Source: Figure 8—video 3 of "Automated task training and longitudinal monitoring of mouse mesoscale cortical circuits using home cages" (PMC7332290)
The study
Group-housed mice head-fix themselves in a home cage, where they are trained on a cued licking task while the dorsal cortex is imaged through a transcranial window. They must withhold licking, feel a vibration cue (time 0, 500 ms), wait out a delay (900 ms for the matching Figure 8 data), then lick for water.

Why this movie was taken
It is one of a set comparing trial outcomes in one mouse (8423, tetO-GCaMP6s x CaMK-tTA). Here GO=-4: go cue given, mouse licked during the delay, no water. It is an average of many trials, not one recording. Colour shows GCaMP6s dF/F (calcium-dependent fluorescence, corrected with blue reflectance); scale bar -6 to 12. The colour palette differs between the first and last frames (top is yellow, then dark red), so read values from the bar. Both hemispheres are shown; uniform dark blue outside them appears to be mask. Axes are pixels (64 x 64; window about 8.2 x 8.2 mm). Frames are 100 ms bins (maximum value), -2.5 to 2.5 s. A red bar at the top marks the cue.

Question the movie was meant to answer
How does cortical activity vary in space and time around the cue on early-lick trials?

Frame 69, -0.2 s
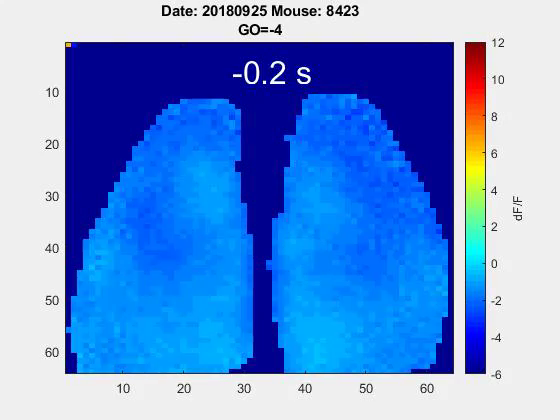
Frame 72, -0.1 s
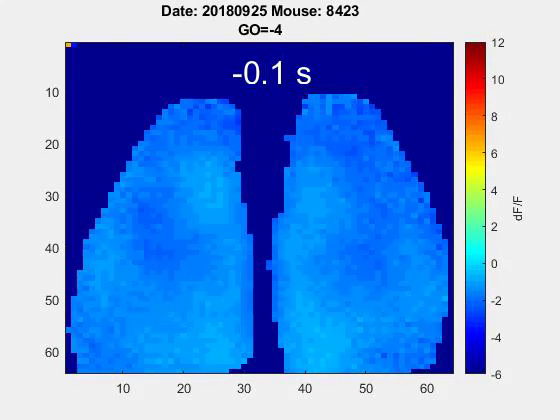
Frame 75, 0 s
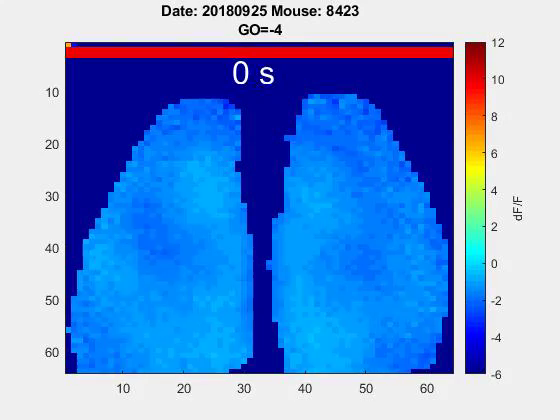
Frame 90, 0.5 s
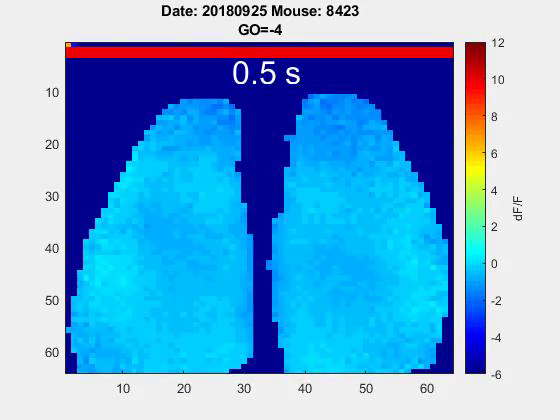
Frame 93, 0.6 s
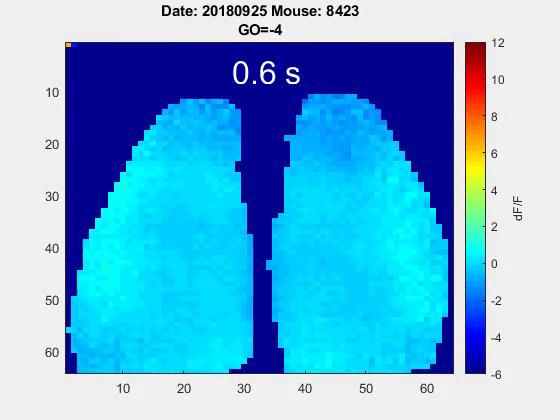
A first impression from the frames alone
The patches that stay low longest through the cue are roughly where the first focal activation later appears. Seen: near -0.5 s the lowest signal forms a broad oblique anterolateral zone. From -0.2 to 0.3 s the anterolateral part recovers and the low shrinks to a more posterior pair of patches, which stay low while the lateral margin rises. After about 1.1 s, foci grow at about these positions before high signal extends forward into frontal cortex. Inference: limb or body sensorimotor cortex may be held low while the mouse is still, then released first at movement, with orofacial and premotor cortex following. Active withholding or simply absent movement feedback could both do this. Baseline referencing could create a deep trough in a high-gain area, but it does not easily explain why the low contracts backward before the cue or outlasts its surroundings during it.

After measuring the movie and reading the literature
Quietest brain patches mirror the movement map
In one mouse, the brain patches that look quietest while it waits to lick are roughly the limb areas that brighten later, mostly because those areas have a large signal swing; a small, repeatable lag of roughly 0.15 to 0.3 seconds behind side and front-side cortex remains after correcting for that.

Two parts of the reader's claim fail. The quiet patches are not the last to recover, since the frontal pole is later at 20% in 8 of 8 hemisphere-movies; nor are they released first, since lateral and anterolateral cortex begin earlier in 8 of 8. Tests of cause need single trials, limb tracking, an outside baseline or optogenetics, and could not be run. Everything measured comes from one mouse.

What is seen is still real. While the mouse waits, a pair of oblique patches over presumed limb sensorimotor cortex looks quietest. They linger early in the cue, and about a second later foci appear close by. On early-lick trials the centres are 0.21 mm apart on the left and 0.40 mm on the right. Overlap is good on the left (Dice 0.80) and moderate on the right (0.57, no better than chance shifts at 0.113). The paired trough repeats in 3 of 3 other movies and the overlap in 2 of 2 with a late focus. The correct-rejection movie keeps the trough without a focus.

The simplest reading is that trough and focus are two faces of one movement map. The trough map is nearly the negative of the earlier licking-period map, r -0.95 to -0.96 in 4 of 4 movies. Scaled to their own ranges, regions fall together. Referring each pixel to the pre-cue trough almost removes the main-movie contrast, from -0.37 to -0.03. Fig. 7F marks the same zone as movement-correlated. That stillness causes the low is inference.

Gain does not explain everything. After scaling, the patch starts to recover 0.09-0.29 s later than lateral and anterolateral cortex in the lick movies, and about 0.5-0.6 s later in correct rejections. The lag survives shifts of box and baseline at 10-20%, but is gone against anterolateral cortex by 50%. Earlier face movement, cue signals, or averaging over variable lick times could all produce it. The false-alarm movie fits the single-map account less well (r 0.24 between its early and late maps).

Other mice give mixed support by eye. Dark patches appear in 2 of 2, deepening on no-go trials as hindlimb movement falls, but late activity overlaps them clearly in only 1 of 2. The 13-mouse early-lick trough is broad.

The paper reports withhold quiescence, movement coupling and limb-then-frontal activity, and plots these averages without comparing positions. Esmaeili and colleagues describe active suppression, but orofacial and cue-evoked. What remains new is small: a position match and a brief lag in one animal.

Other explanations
1. Active holding-down of limb cortex (about 5-8%). For: post-cue lag, and patches persist in correct rejections. Against: no lower than gain predicts before the cue. Untested causally.

2. Pure F0/display artefact as sole cause (about 5%). F0 sets sign and depth, and re-referencing removes nearly all main-movie contrast, which supports a strong contribution. A fixed offset cannot change recovery order, and the scaled lag survives the settings tried.

3. Blood signal (about 5%). At the ALM pixel in 8423, blue reflectance moves little. In 8474 it moves in mirror image by about 1-2 units, so correction matters more there. Not plotted for the limb patch.

4. Earlier return of face/whisker movement or cue signals outside limb cortex, leaving limb behind: likely source of the residual lag (about 60% for that part), inferred only. Region-resolved movement was not available.

5. Averaging over 220 early-lick trials with different lick times could turn simultaneous starts into a graded order. Not excluded; untestable here.

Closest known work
Nearest opened:
- PMC7332290 (source; opened): same data; reports quiescence, movement coupling, limb/motor then frontal activity. Left as new: only the trough-focus position match and the small scaled lag, in one mouse.
- PMC8285666 (Esmaeili 2021; opened in passages): delayed licking, widefield imaging. Same: local decrease while licking is withheld; later widespread activity largely follows anticipatory movement. Differs: orofacial, transient and cue-evoked with causal test; here limb-centred, present before the cue, gain-like, no causal test.

Abstracts only, not opened:
- PMC8324299: movement-related activity across dorsal cortex in a visual choice.
- PMC8186564: widespread execution signals.
- PMC7758730: global state change with engagement.

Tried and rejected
- Lowest-10% centroids over the whole window were pulled to the frontal pole, so overlap uses a sensorimotor domain. This raises overlap by construction; the shifted-patch null only partly corrects it. Four of six hemisphere overlaps have null below 0.05; main right (0.113) and false-alarm left (0.089) do not.
- Trough-defined ROIs were replaced by fixed boxes, still placed after seeing maps; box and window shifts tested in a check. The 72 settings reuse 8 hemisphere-movies and are not independent.
- 'Released first' and 'last anywhere': both failed.
- Lag to medial motor cortex: failed in the hit movie, 6 of 8 overall.
- Displayed-trial mean as F0: movie means are +0.74, +0.26, -0.82 and +0.45, not zero.
- Replication in other mice: only by-eye montages, 1 of 2 with clear overlap.

